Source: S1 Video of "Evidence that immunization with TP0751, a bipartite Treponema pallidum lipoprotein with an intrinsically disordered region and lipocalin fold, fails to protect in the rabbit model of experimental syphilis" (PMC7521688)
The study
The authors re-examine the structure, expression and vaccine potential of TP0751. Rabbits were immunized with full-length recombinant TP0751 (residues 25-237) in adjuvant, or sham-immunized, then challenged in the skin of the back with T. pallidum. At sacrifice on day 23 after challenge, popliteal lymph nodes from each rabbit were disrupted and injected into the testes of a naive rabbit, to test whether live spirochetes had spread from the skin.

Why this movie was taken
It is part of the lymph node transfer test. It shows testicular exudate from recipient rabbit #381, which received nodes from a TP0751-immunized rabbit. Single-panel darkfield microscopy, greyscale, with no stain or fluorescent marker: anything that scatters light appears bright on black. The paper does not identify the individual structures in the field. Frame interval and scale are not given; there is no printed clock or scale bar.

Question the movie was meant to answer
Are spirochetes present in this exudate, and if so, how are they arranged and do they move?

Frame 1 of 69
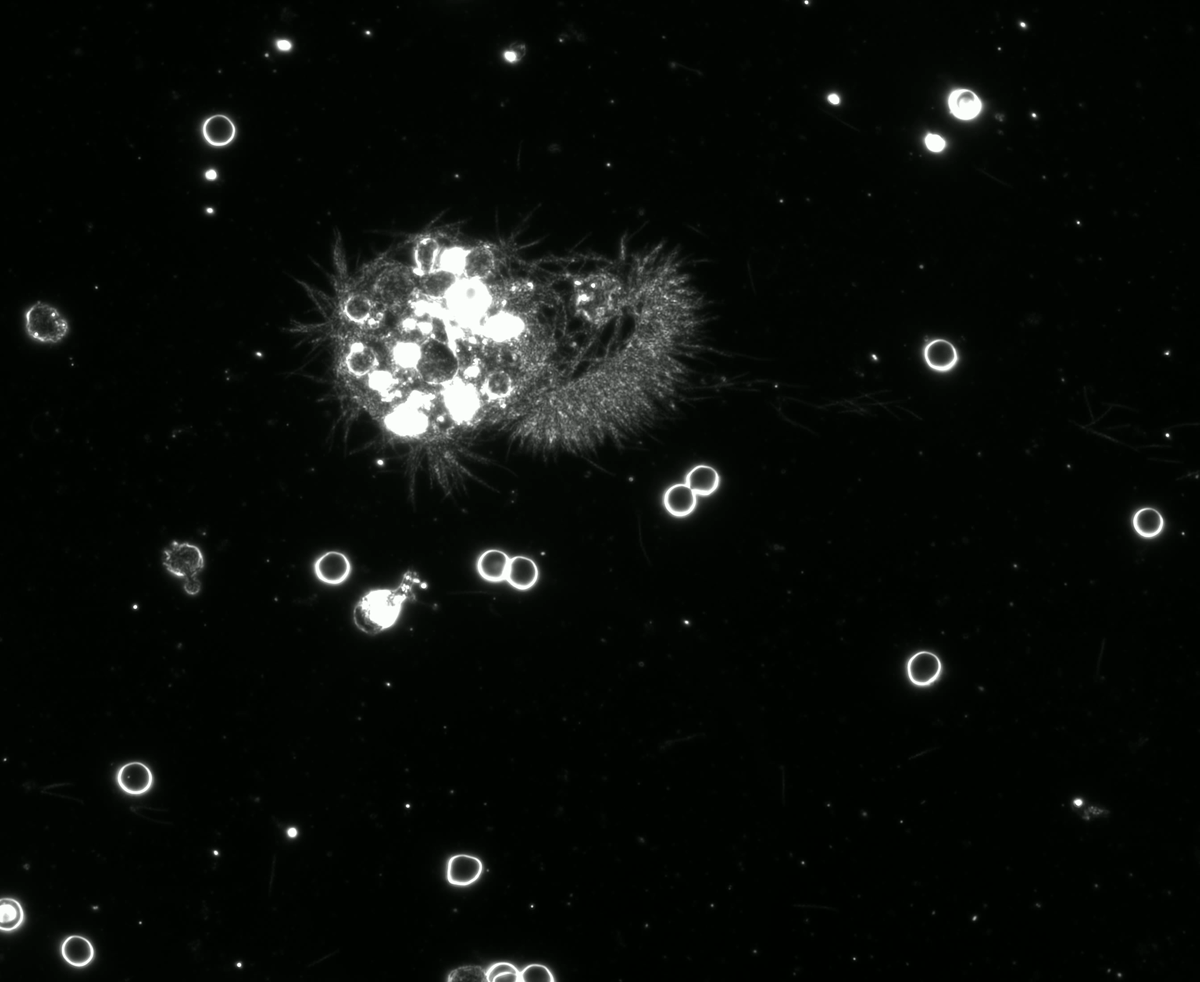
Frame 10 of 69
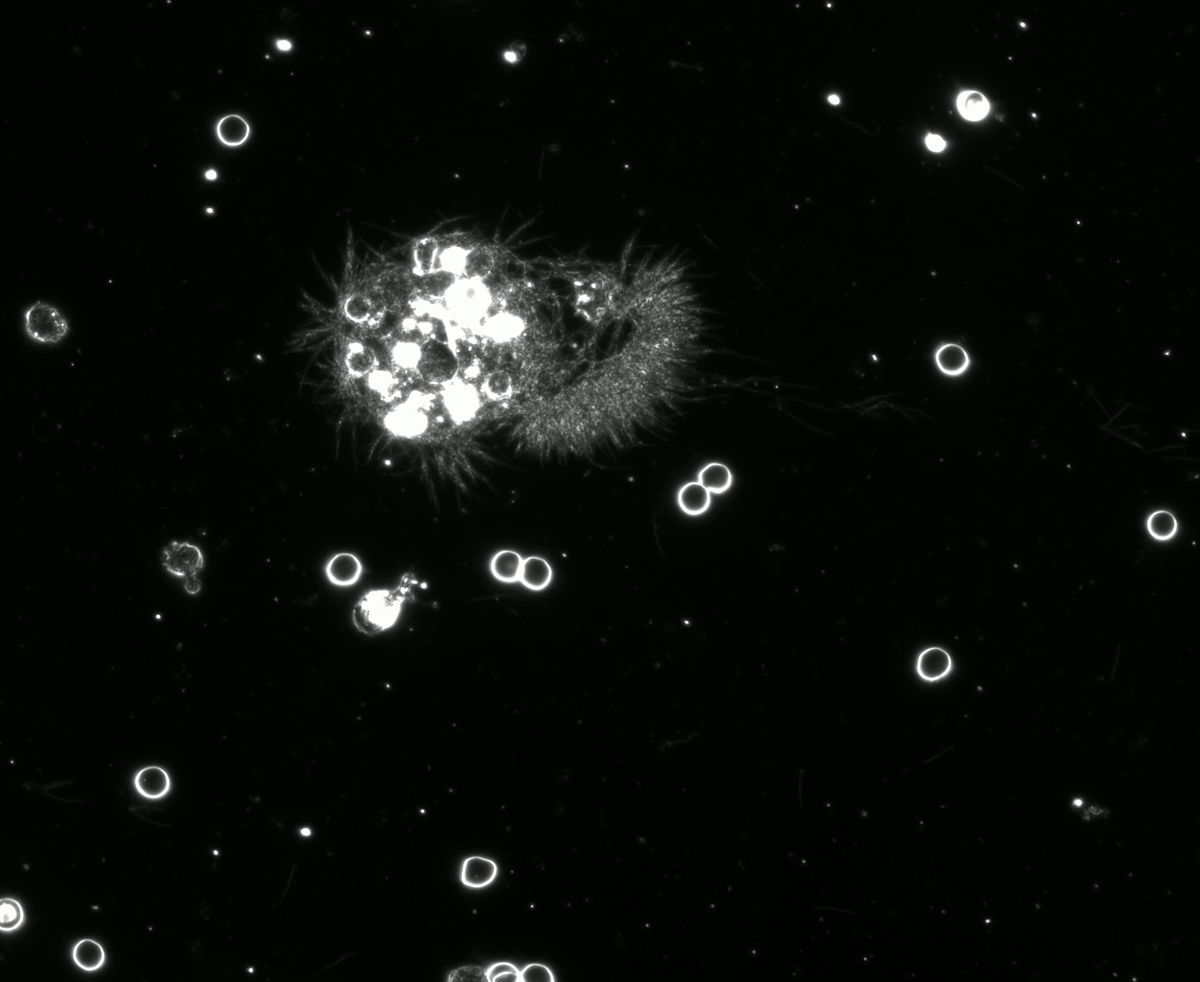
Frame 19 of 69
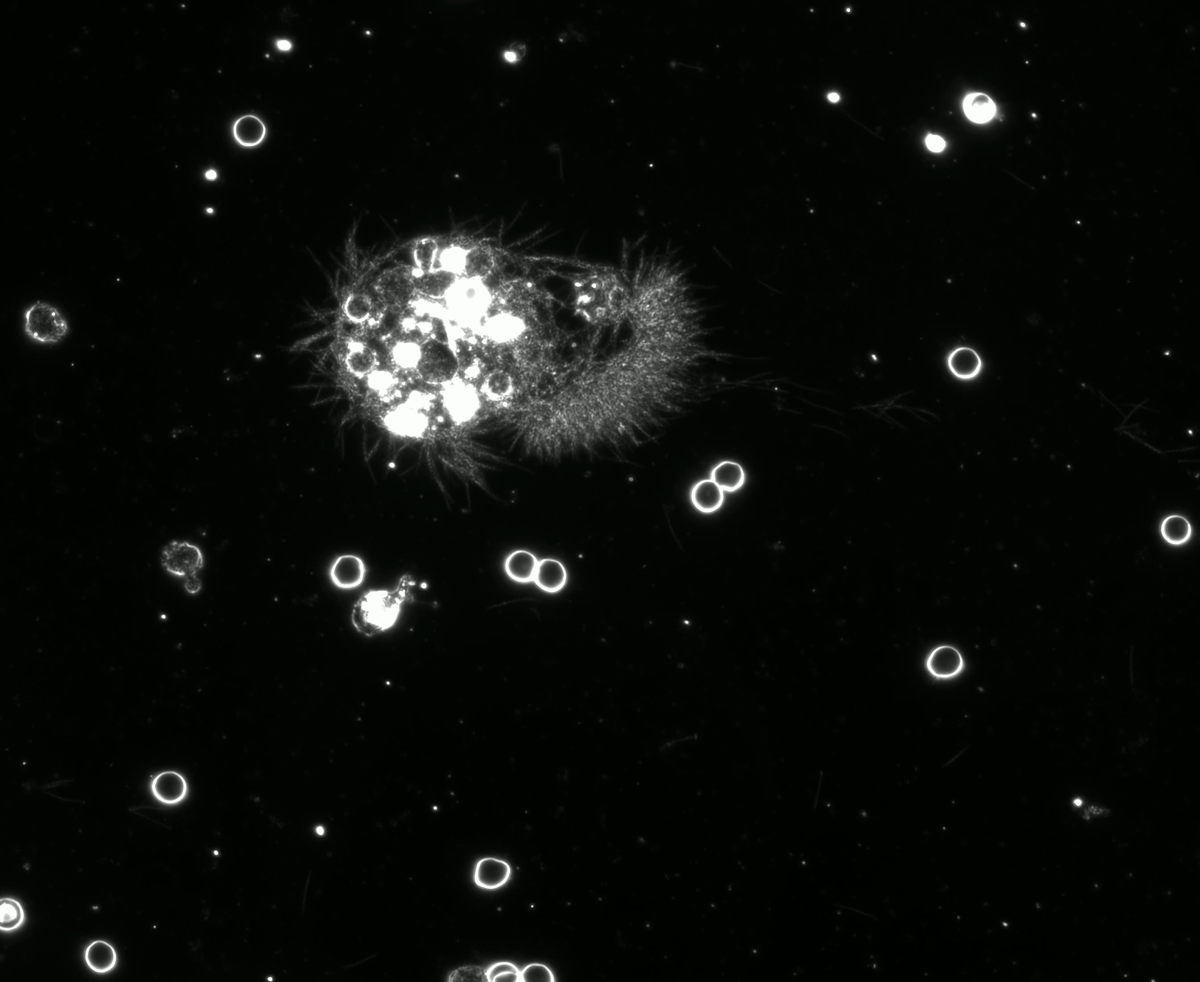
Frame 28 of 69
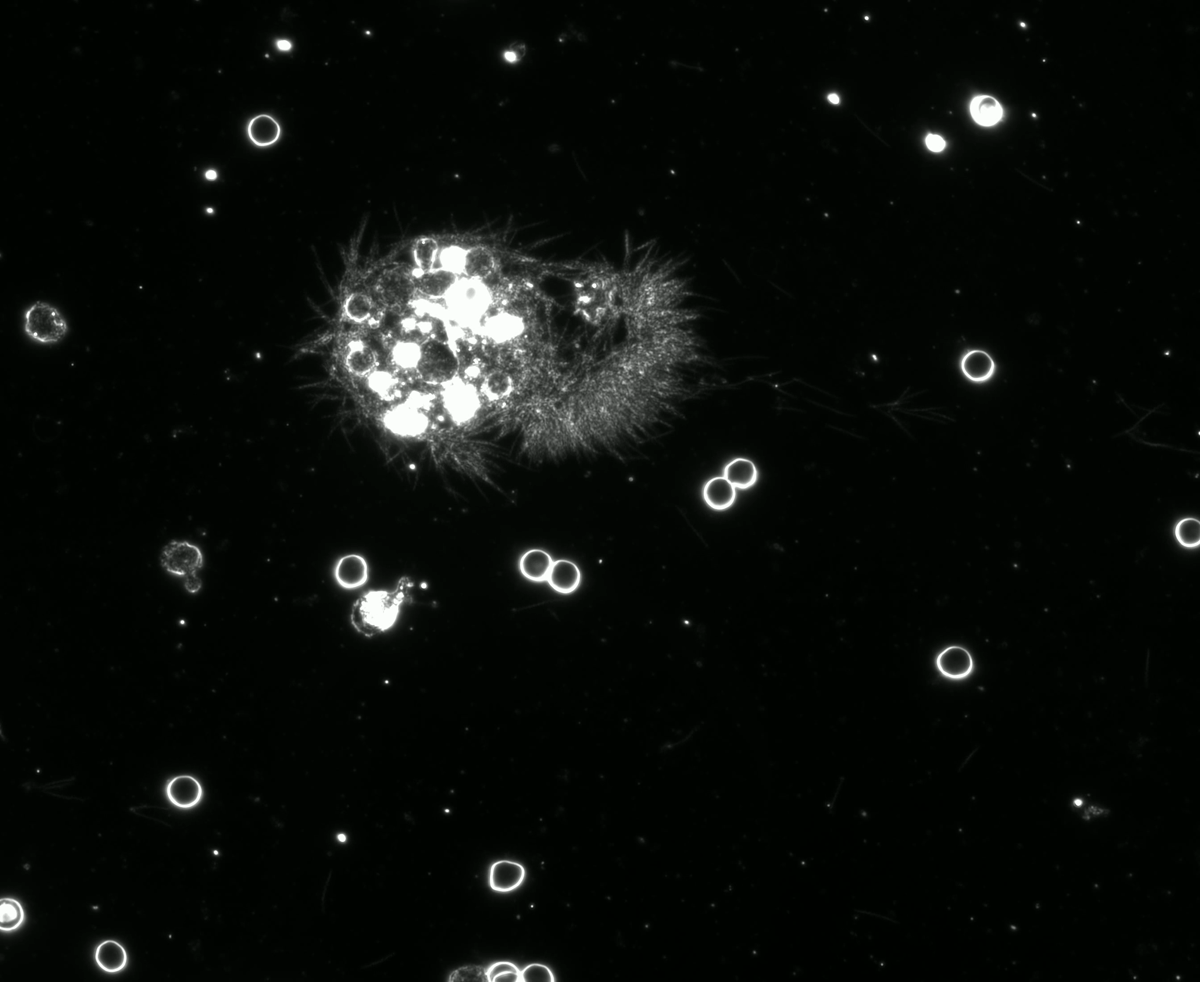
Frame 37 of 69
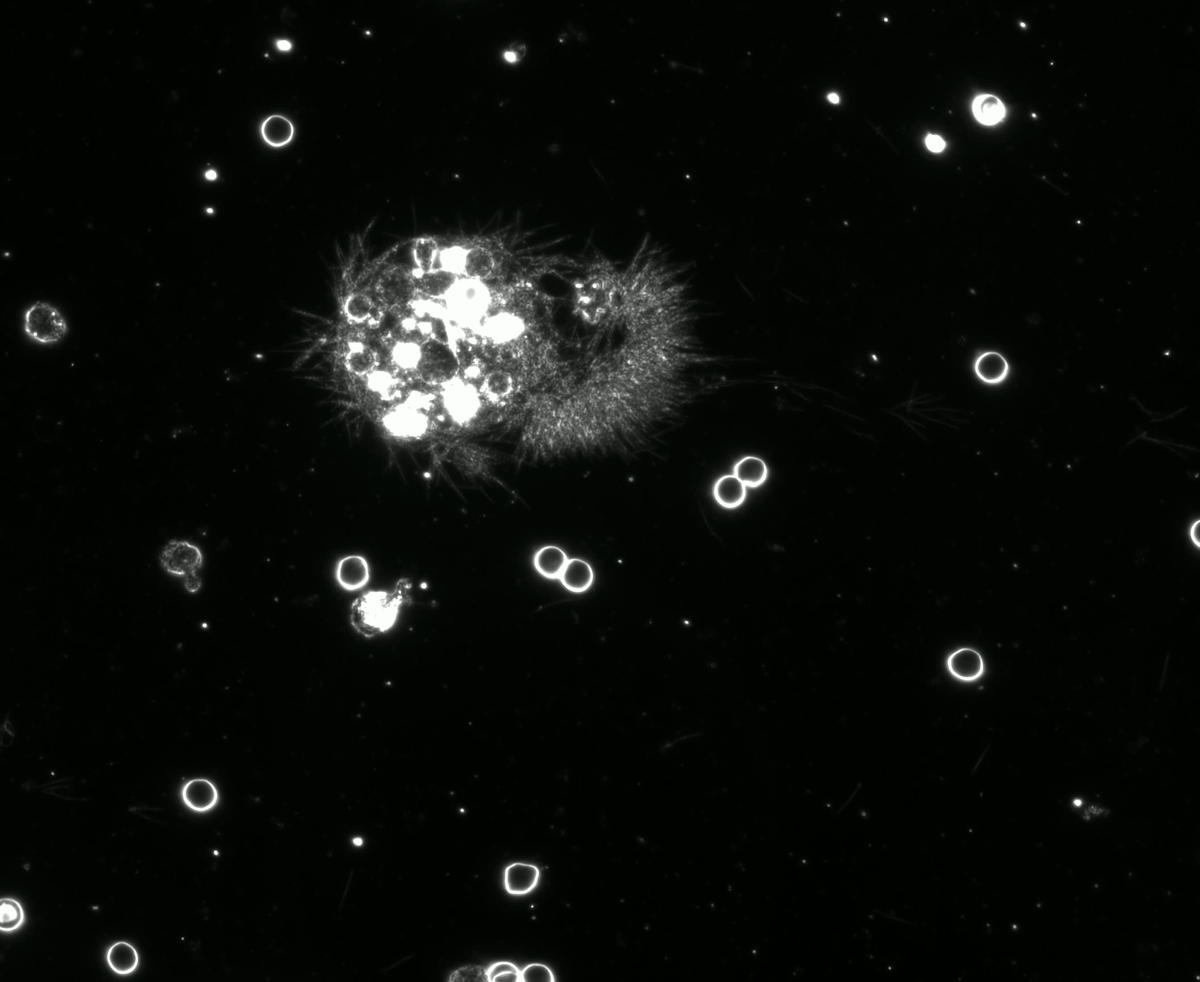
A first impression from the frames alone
Two attachment patterns on adjoining lobes: an even radial carpet and sparse long tufts. One lobe carries a dense fringe of fairly even length pointing outward, with a darker interior crossed by strands. The neighbouring granular lobe carries sparse, longer, irregular tufts. Both lie in the same fluid. Inference: the lobes may be different host-cell types or states, with different exposed matrix or receptors. Dense loading could also force neighbouring spirochetes to stand upright. The even length also suits a multiciliated cell, perhaps from the efferent ducts, so the fringe and the tufts may not be the same kind of structure. The slow, uncoordinated rearrangement and the lack of a visible travelling wave favour spirochetes, but the unknown frame interval could hide a ciliary beat.

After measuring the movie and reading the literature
Syphilis bacteria coat a cell clump unevenly
In fluid from an infected rabbit testis, moving filaments that are very probably syphilis bacteria stand more densely on one part of a single clump of host cells than on its neighbour, but the movie does not show that the cells or the filaments are of two kinds.

What cannot be settled comes first: there is one clump, no label, no optical section, no frame interval and no uninfected control. The beat test failed its positive control inside the carpet, and a clean density split between the lobes holds only for some ways of drawing the edge.

The movie shows a clump of host cells and debris bristling with fine moving filaments. The first reader saw an even carpet on the right lobe and sparse long tufts on the left, and asked whether they mark different structures or different host cells.

The right lobe is denser. Just outside its permanently filled edge, 6 of 6 right sectors carried more resolved filaments than all 8 left sectors. On re-testing, the right mean was higher in 22 of 24 edge settings, but complete separation held in only 5 of 24 with a fixed peak threshold and 11 of 24 with a scaled one, and the difference vanished near the tips. The excess is usually 1.2-1.5 fold. A length difference is not established: reach and traced lengths overlap, although 4 of 8 left sectors have a longer median reach than any right sector.

The pattern does not follow the lobes cleanly. Moving texture continues across the junction and between the left granules, while a clear vesicle there shows almost none. A quarter of the left lobe is saturated, so coverage cannot be compared in full.

The filaments are very probably treponemes. They look alike everywhere, and free ones are roughly 7-13 micrometres long with red cells as a ruler. Filaments at both rims wander as continuous lines, and the right rim shows no beat where a 2-pixel one would have been seen. Both lobes share a weak ripple near 1 micrometre, but free filaments do not exceed their control, so it is not counted as a helix. Cilia are unlikely, not excluded.

The best account is end-on attachment at different densities, with overlap and viewing geometry exaggerating the contrast. What sets the density (host receptors, cell state, local growth, clump history) is untested. Red cells drift right (8 of 8), and filaments on the left drift mainly one way, so flow may help gather tufts.

The paper reports 'an immense cluster of motile organisms' here, with stills of scattered treponemes, but not this arrangement. Stable single-pole attachment on cultured cells is published, as are treponemes on testicular cell surfaces. What remains new is one example of a carpet beside a sparser surface. The useful test is treponeme and host-cell labelling, sectioned, over several clumps.

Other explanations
1. Different host-cell types or receptors on the two lobes (about 0.3 as a contributing cause; the first reader's main inference). For: the lobes differ optically and in edge density. Against: only two lobes, patchy within each, texture continuous across the junction, no cell marker. The deciding test, host-cell labelling over several clumps, cannot be run here.

2. Multiciliated cell on the right (about 0.05). For: dense radial fringe; no label; a beat inside the carpet, or one aliased by the unknown frame interval, is not excluded. Against: filament segments up to 61 px, wandering continuous lines and no oscillation at the rim, where a 2 px coherent beat would have been seen (real peak/base 1.16; injected 1.39).

3. Saturation, edge definition and geometry (about 0.25 as the whole explanation). For: 25% of the left lobe is saturated; clean sector separation occurs in only 5 or 11 of 24 settings and vanishes near the tips. Against: the right mean is higher in 22 of 24 settings with either peak threshold, and the left profile is seen against a dark field; two left vesicles show little moving coat (SD 1.5 and 3.5).

4. Flow combing (minor, about 0.2 contributing). Tracked red cells move right at 0.6-1.7 px/frame (8 of 8); lower-left filaments lean and drift the same way. It may gather tufts but does not explain the carpet.

5. Local growth or how the clump formed, without selective attachment (about 0.3 contributing): not distinguishable in one short movie.

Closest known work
Nearest: PMC13720188 (opened, keyword passages). Live imaging of T. pallidum on human and rabbit epithelial lines: surface crawling and stable single-polar attachment with the other pole free, both in one field; non-supporting lines kept more bacteria unattached. Same: end-held filaments with free motile ends, and attachment depending on cell line. Left as new: only the dense upright carpet beside a sparser surface in one ex vivo testis clump.

PMC11708019 (opened, keyword passages): GFP T. pallidum numerous on the surface of testicular cells in infected rabbits and on Sf1Ep cells. Same: surface attachment in testis. Different: cryosections, no density pattern in the passages read.

PMC6020297 and PMC8545124 (opened, keyword passages): tangled clusters of 2-10 bacteria, also common in rabbit extracts; clumps of 3 to >10. Different: far smaller, no host cell described.

PMC13037089 (opened, keyword passages): fibroblast co-culture; no attachment pattern in the passages read.

The 1970s attachment papers (Hayes 1977; Fitzgerald 1975, 1977) were seen only as references and not read; they may already describe cell-to-cell variation.

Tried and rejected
- Length difference between carpet and tufts: ranges overlap, though half the left sectors reach further; not established either way.
- 'No overlap in density', kept in the first draft: narrowed after a check.
- Cilia: disfavoured at the rim only; the beat test failed its positive control inside the carpet.
- Camera drift or splicing: crop shifts at most 0.3 px and no frame-difference jump.
- Pitch: a check gave a shoulder only; a check returned no output; a check gave a weak shoulder absent above control in free filaments, and its peak finder sits on a whitened slope. No pitch claimed.
- Interior strands: 10 traces, too few.
- Comparing the two lobes' interiors: blocked by left-lobe saturation.
- 'Lone granular cell' and 'ring cell' boxes in a check mostly missed the cells (mean 3.3-3.7); not used.
- Real-time speeds: frame interval unknown.

